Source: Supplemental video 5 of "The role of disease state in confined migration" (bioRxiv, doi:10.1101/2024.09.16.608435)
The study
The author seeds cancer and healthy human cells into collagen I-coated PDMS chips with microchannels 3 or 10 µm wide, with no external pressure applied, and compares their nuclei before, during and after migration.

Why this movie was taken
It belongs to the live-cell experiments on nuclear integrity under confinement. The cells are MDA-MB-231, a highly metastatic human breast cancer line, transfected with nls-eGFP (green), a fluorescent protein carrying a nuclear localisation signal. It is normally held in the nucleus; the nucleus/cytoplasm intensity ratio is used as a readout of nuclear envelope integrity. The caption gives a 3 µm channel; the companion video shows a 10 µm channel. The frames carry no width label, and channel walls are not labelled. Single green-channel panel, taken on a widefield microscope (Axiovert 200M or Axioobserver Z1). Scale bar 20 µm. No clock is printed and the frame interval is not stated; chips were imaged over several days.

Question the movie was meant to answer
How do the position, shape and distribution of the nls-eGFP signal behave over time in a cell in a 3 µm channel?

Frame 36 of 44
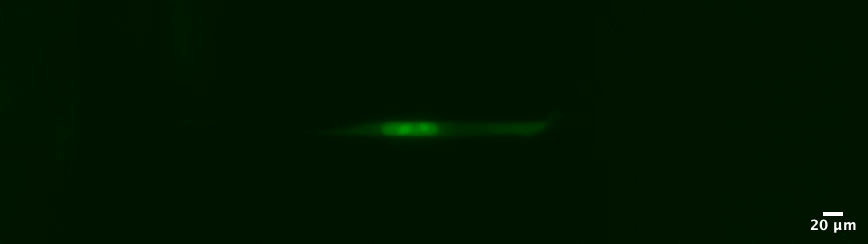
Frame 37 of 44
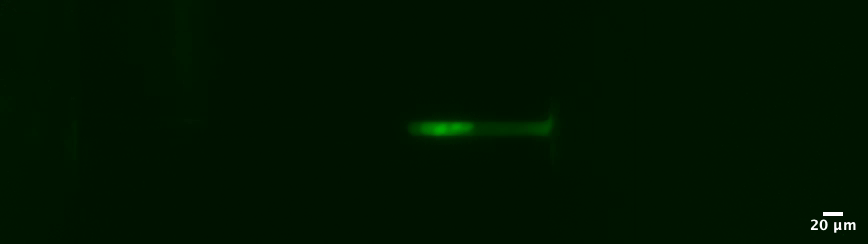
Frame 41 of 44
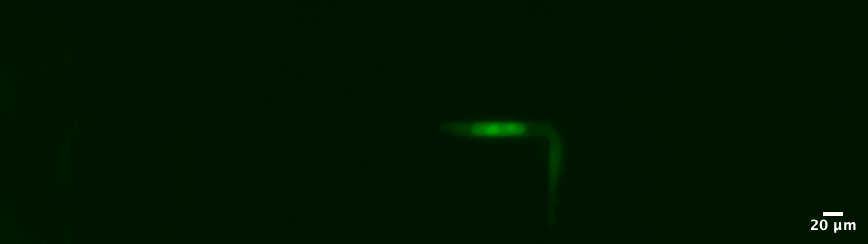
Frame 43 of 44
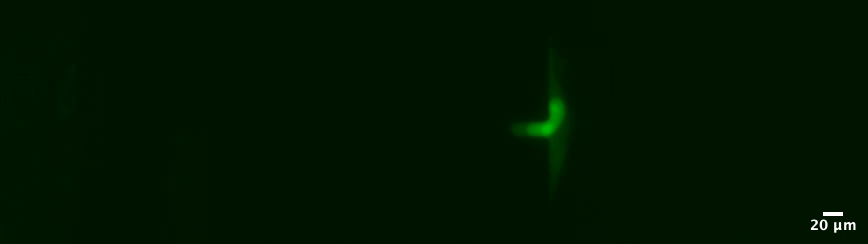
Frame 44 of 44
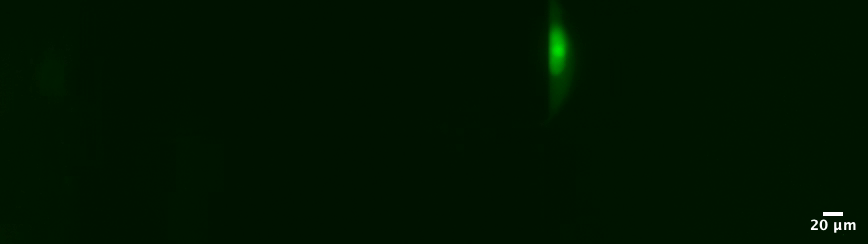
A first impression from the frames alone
Nucleus leaves the channel against the long established arm and follows a newer one. Seen: the front first commits to one arm about 30 µm long in one direction along the exit face (frames 41-42). In the next distinct image the nucleus bends the opposite way into a new arm, while the old arm survives at about 23 µm. By frame 44 the body has followed the newer arm and the old one is gone. The arm that was larger and older therefore did not set the nuclear route. Inference: the choice may depend on adhesion strength, centrosome or perinuclear actin position, or rear pushing plus a random turn at the corner. This complicates the simple reading that front anchorage alone pulls the nucleus, which the earlier frames favour.

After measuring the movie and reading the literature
Nucleus exits opposite the front's early long arm
As one breast cancer cell left a narrow channel its front leaned and then stretched far to one side, but by the next picture it had an arm on each side and its nucleus had turned the other way; the turn itself was not filmed, so one cell cannot show that the nucleus ignored the leading arm.

What is missing comes first: this is one exit of one cell, and the turn lies between two images of unstated spacing. No actin, adhesion or centrosome marker was filmed. Which moved first, arm or nucleus, is untested.

What is seen is clear. A cell reaching the mouth of its channel must turn along the wall. In frame 41 everything outside the mouth points down, 88 px beyond the channel edge. In frame 43 there is an arm on each side, and the bright nuclear signal outside lies only above. In frame 44 the whole cell is above. It is one bright object with continuous signal, not a splice.

The first reader was right that an early lead did not predict the route: the lower side was longer and brighter in 3 of 3 distinct images 39, 40 and 41, though frame 37 is mixed. This counts against any reading in which the arms here were merely fleeting, and I lowered my confidence for it. But the long arm exists in one distinct image, since 42 repeats 41. The upper side was not simply new: it was probed alone in frame 36 and alongside the lower in 37-40, then withdrawn. And in the only image of the turn the lower arm has shortened to 64 px while the upper side reaches 78 px, longer at 7 of 7 thresholds. So the claim that the nucleus left against the larger arm is not shown. Equally, the upper side contains nucleus, so its length may be a result of the turn.

The 10 µm movie, also one cell, shows that an early lead can change hands: with the nucleus in the channel the longer arm switches four times in frames 14-24, at all five thresholds. Its mouth is filled by a dark body, so it cannot test the nuclear turn. FUCCI movies do not show arms.

My explanation, about 75% likely, is competition between arms in which the early leader can lose before the nucleus commits. This is known from neutrophil-like cells at bifurcations (PMC10150694) and from endothelial cells and macrophages on networks (PMC12757058). The source paper does not discuss it in its text, Figs 7-8 or the video stills. A nucleus steered by another cue stays possible, about 10%.

A side result: the printed scale bar makes the channel about 475 µm long, against 157 µm in the FUCCI chip and 150 µm in the cited design. If the chip is the same, lengths read from the bar are about three times too large.

Minute-scale imaging of many exits would decide.

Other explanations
1. Nucleus steered against a leading lower arm by centrosome side, perinuclear actin or rear push. For: lower side led in f39-41 and remained long in f43. Against: in 1 of 1 image of the turn the upper side was longer. Order not filmed; no marker. About 13%.

2. Cytoplasm and nucleus moved up together and the upper arm is a result of the turn. For: nucleus and arm appear in the same image. Against: the arm tip (y about 46) lies well beyond the bright nuclear signal (y 99). Cannot be separated from 1 here. About 7%.

3. Splice, flip or second cell. Against: one bright object in each image, total signal 110-137 thousand in f39-44, fixed wall and scale bar. Under 3%.

4. Unlabelled neighbours or a gradient at the exit. For: FUCCI movies show many cells along the exit wall. Not visible in this movie; could act within any of the above.

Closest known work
Nearest: PMC10150694 (opened, passages), HL60 neutrophil-like cells at symmetric bifurcations. Same: competing fronts, early asymmetries in shape, actin, myosin, nucleus or microtubules do not predict the turn, one front retracts. Differs: fast chemotaxing cells, over 160 events per dataset, markers.

PMC12757058 (opened, passages), HUVECs and macrophages on hexagonal networks. Same: winning and losing arms with seesaw protrusive activity. Differs: open networks, not a channel mouth. Its cited Ron et al. 2024 Nat Phys was not opened.

PMC2806915 (opened, passages): the chip design, 150 µm channels; no exit arm choice in the passages read.

PMC6744572 (abstract only): energetic costs of path choice in confinement.

Left as new: only the setting, one nls-eGFP MDA-MB-231 cell at the mouth of a 3 µm channel.

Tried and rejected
41 and 42 as two time points: same image. Printed scale bar: about 3x off. Threshold effects: swept 5 to 7 thresholds; order unchanged in f39, f40, f41, f43, but not in f37. My first claim that the arms here simply collapse within one interval: narrowed, since the lower side led in 3 of 3 images f39-41. FUCCI exits as an arm test: arms not visible. Video 6 as a nuclear-turn repeat: a round dark body fills the mouth, and automatic nuclear tracking failed after about f25. Video 2: a blue nuclear image series with no channel exit.

